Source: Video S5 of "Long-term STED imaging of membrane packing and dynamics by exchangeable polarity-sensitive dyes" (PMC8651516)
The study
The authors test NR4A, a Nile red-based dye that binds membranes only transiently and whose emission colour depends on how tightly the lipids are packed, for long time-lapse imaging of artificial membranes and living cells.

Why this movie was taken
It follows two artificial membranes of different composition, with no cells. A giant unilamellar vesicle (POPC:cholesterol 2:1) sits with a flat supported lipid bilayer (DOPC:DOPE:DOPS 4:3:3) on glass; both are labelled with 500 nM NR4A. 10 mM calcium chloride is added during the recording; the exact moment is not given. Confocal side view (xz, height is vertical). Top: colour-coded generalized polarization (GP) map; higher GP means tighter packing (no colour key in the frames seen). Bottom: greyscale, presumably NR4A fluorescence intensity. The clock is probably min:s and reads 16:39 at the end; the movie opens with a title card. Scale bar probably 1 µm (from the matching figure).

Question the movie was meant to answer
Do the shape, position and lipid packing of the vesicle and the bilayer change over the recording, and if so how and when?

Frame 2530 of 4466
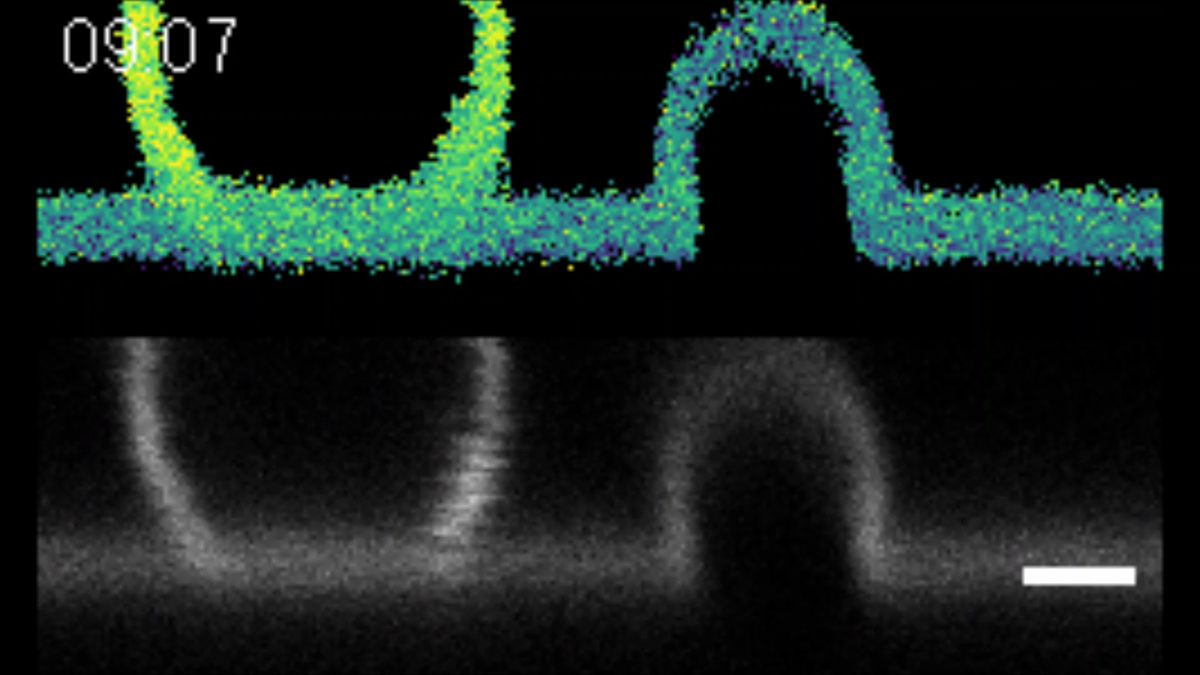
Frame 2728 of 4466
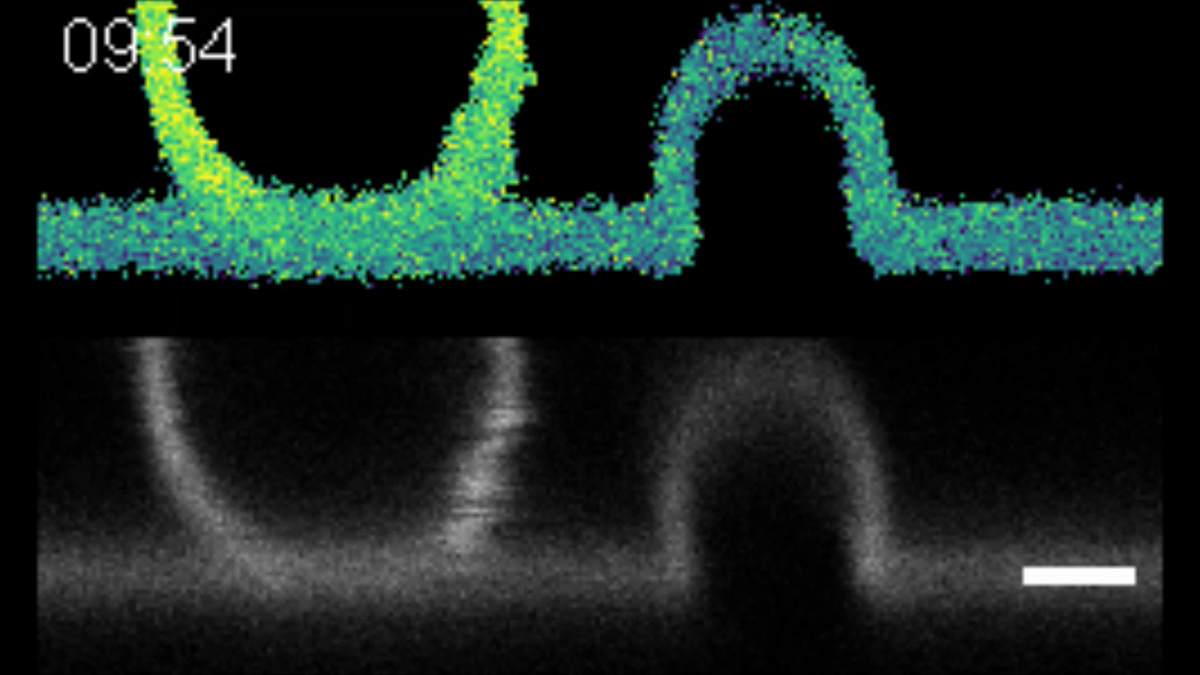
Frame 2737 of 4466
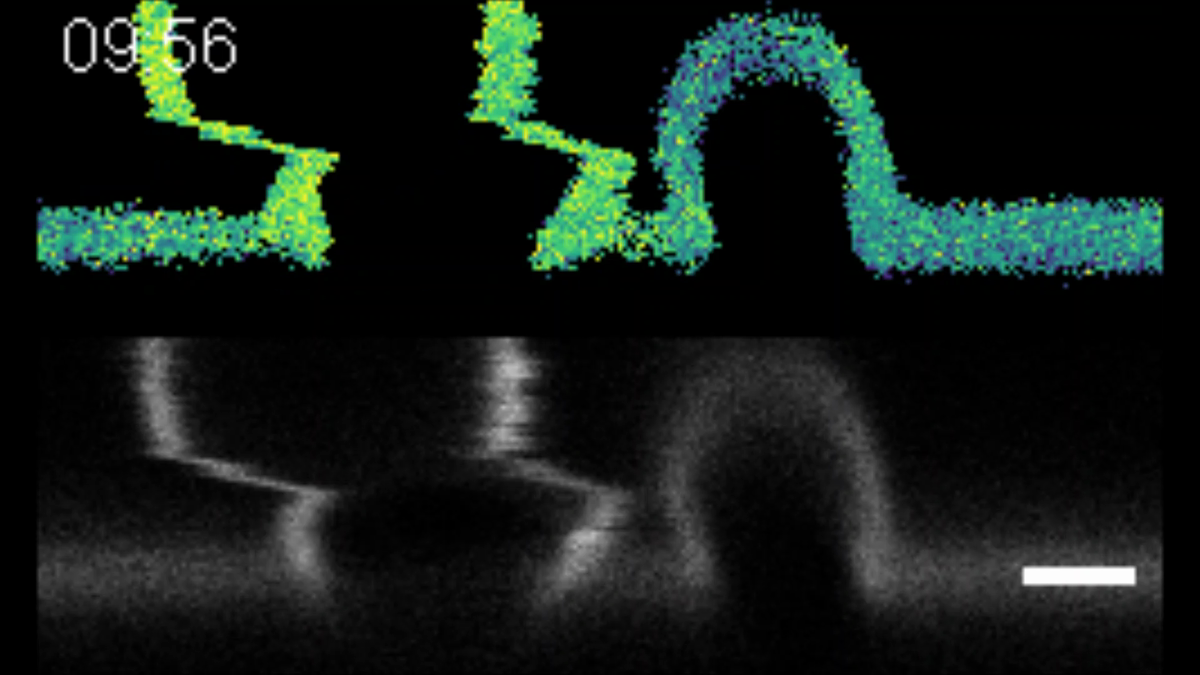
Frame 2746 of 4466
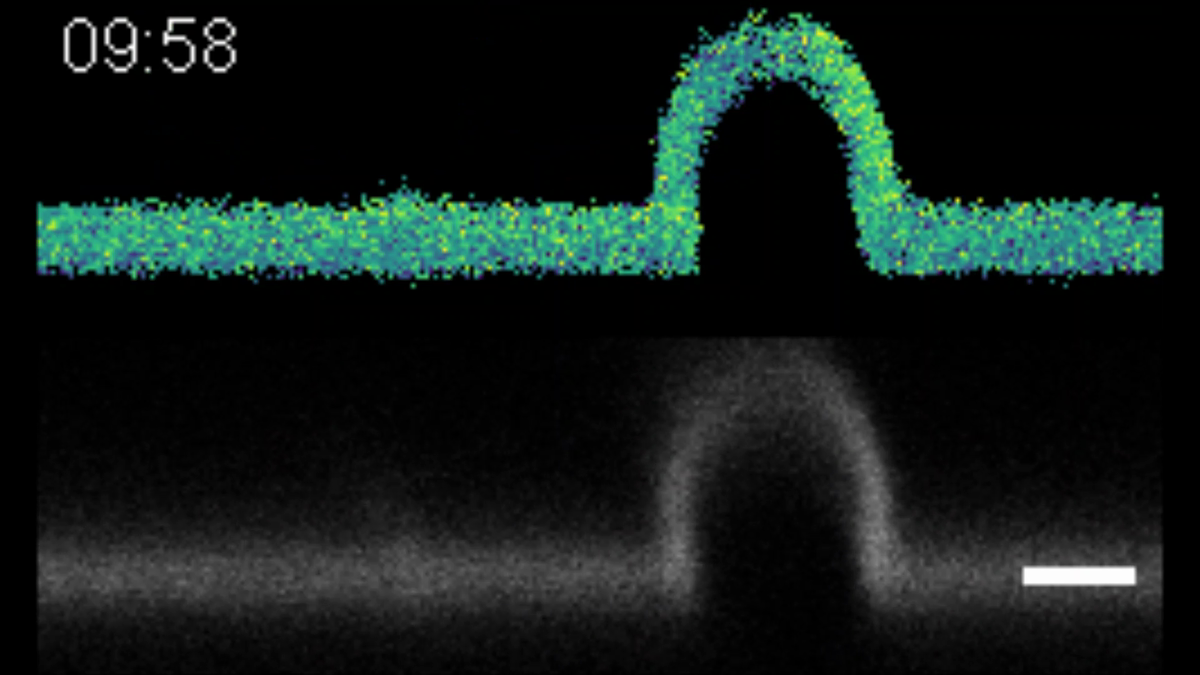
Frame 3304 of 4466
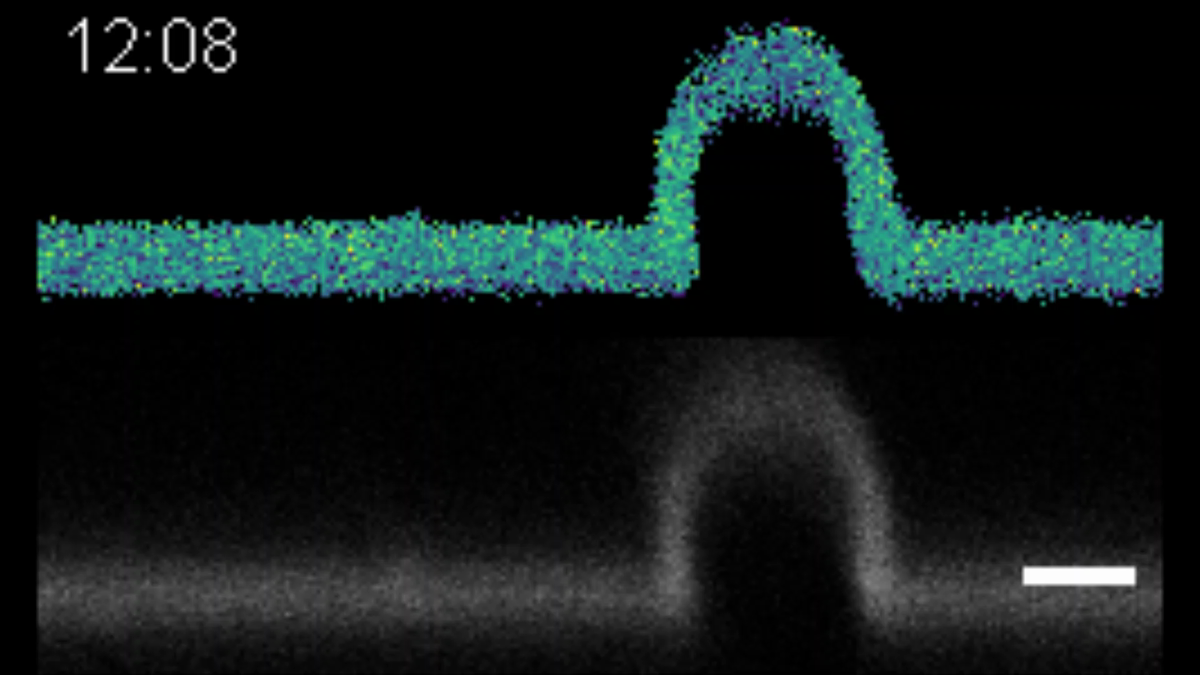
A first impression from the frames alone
The area budget of the vanished vesicle does not obviously close. Seen: the second vesicle is about 3 µm wide, leaves within one scan interval, and leaves a flat bilayer with a small bump. The opening beneath it was only about 2 µm wide. Inference: if both are round, the vesicle carried close to 30 µm² of membrane while refilling the hole needs about 3 µm². Established knowledge: lipid bilayers tolerate only a few per cent of area change, so a continuous glass-bound bilayer cannot simply absorb the rest. Lipid must have pushed into bilayer defects or edges out of view, stacked or budded away out of plane, or left with a detaching vesicle after a brief exchange. The GP rise shows that some packing-raising lipid entered, but not that all the membrane did.

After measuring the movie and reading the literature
Vanished vesicle's lipid reached bilayer; area fate unseen
In one event, an artificial vesicle opened and vanished within about two seconds while a short pulse of tighter-packed lipid spread along the flat membrane, more than the hole alone would need, but the movie cannot show whether the vesicle flattened into the membrane or slid out of view.

What could not be tested comes first. There is no volume image, lumen dye, second lipid label or independent lipid diffusion value, so this movie cannot show where the membrane area went. All that follows is one event (1 of 2 opened vesicles in the movie; 0 of 2 other fusion movies repeat it).

The event is real. A vesicle of radius 1.6 um (circle fits, 9 of 9 scans) sat on the bilayer. In one scan at 09:56 it slid 1.3 um sideways, its floor opened as the slide ended, and its walls narrowed to a 2.15-um mouth. Two seconds later the bilayer was continuous with a small bump. A sphere of that size has 32-33 um2, the hole 3.6 um2, so the reader's arithmetic holds if the vesicle was round in depth.

A pulse of tighter packing ran outward. It was +0.20 at the rim during the opening, +0.069 on the left and +0.037 on the right two seconds later, and gone by 15-20 s. A spreading model with the source in the plane prefers 42 um2 of vesicle-like lipid; one vesicle surface fits about as well, and 3-15 um2 clearly worse. Sixty-eight overlapping quiet windows gave at most 5.7 um2. But the amount scales with the unknown diffusion coefficient, each side alone does not fix it, and without the first two scans the best value is 17 um2. So more lipid spread than the hole needs under this model, and the whole vesicle is compatible but not proven.

The dye reads composition in one leaflet, and lipids can swap without adding area. The bump (~0.1 um2) and the first dome (<2% wider) are not the main sinks. The reader's claim that a continuous bilayer cannot absorb the rest is not sound: 33 um2 is 2% of a disc of 23 um radius.

I favour collapse into the bilayer at about 50%. Against it, the first opened vesicle stayed as a dome to the end. The main rival, about 35%, is that the opened dome slid out of the plane with its hole; then no area is missing. My haze check cannot exclude this, since haze fades within about 0.5 um of a wall. Detachment after exchange is less likely (10%).

The paper crops its figure to the first vesicle and does not discuss this one in the passages read. The nearest opened paper, PMC8071798, already describes vesicle collapse and lasting three-dimensional intermediates on planar membranes. What is left is one side-view case with a fittable packing pulse, so I score it low to moderate.

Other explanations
1. The opened dome slid out of the xz plane, about 35%. For: it had just moved 1.3 um sideways; a sliding dome carries its hole away, so no area is missing; it would also shed high-GP lipid. A ~2 s release time fits slightly better (chi2 264-268 against 273), though with D of 18-20. The low haze at 09:58 does not count against it: haze beside the first dome's wall falls to baseline by ~0.5 um, so a dome more than about that far off plane would be invisible. Against: the first dome stayed in place; instantaneous sources 4-6 um off plane fit worse (chi2 286-292).
2. Exchange, then the vesicle detached whole, about 10%. For: GP cannot separate exchange from added area. Against: a ~2-um mouth would have to pinch off and the hole heal within ~2 s.
3. Membrane piled up at the bump: rejected as the main sink, ~0.1 um2.
4. Uptake by the first dome: rejected as the main sink; in-plane width grows <2%.
5. Splice, refocus or display artefact, <3%: the refocusing jumps at 06:25 and 12:31-12:33 give no such pulse, and 68 quiet windows give at most 5.7 um2.

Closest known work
Nearest opened: PMC8071798 (passages). Vesicles on pore-spanning membranes mix lipid, hold a 3-D intermediate (mean 6.7 s) and collapse into the target membrane, or stay 3-D; it says free-standing parts take up incoming lipid, in contrast to supported bilayers. Same: collapse against persistence and the area question. Left as new: a micrometre vesicle in side view on a continuous supported bilayer, with a packing pulse that can be fitted, in one event.
PMC8651516 (source, opened): same preparation; reports hemifusion then a stable dome.
PMC13507246 (opened at passages): calcium drives GUVs to lipid mixing, fusion or bursting; no supported bilayer.
PMC5680215 (opened at passages): plasma membrane vesicles ruptured onto a support by an air-water interface.
PMC4499801 and PMC9097520 (title and abstract only): single fusion events on pore-spanning membranes; giant vesicles forming patches on bare substrates.

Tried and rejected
Greyscale as an area measure: rejected, the ~5% rise decays with GP and cannot count net added area. Fixed-row baseline gave a false 0.05 GP shift; a drift-tracked band removed it (-0.143 against -0.140). Source distance and release time are degenerate with D. Left-only and right-only fits leave D unbounded, and dropping early scans lowers A to 24 and 17 um2. Haze as a test for a dome off plane: rejected, blind beyond ~0.5 um. First-vesicle hemifusion as calibration: no bilayer rise above ~0.005, too slow to use.

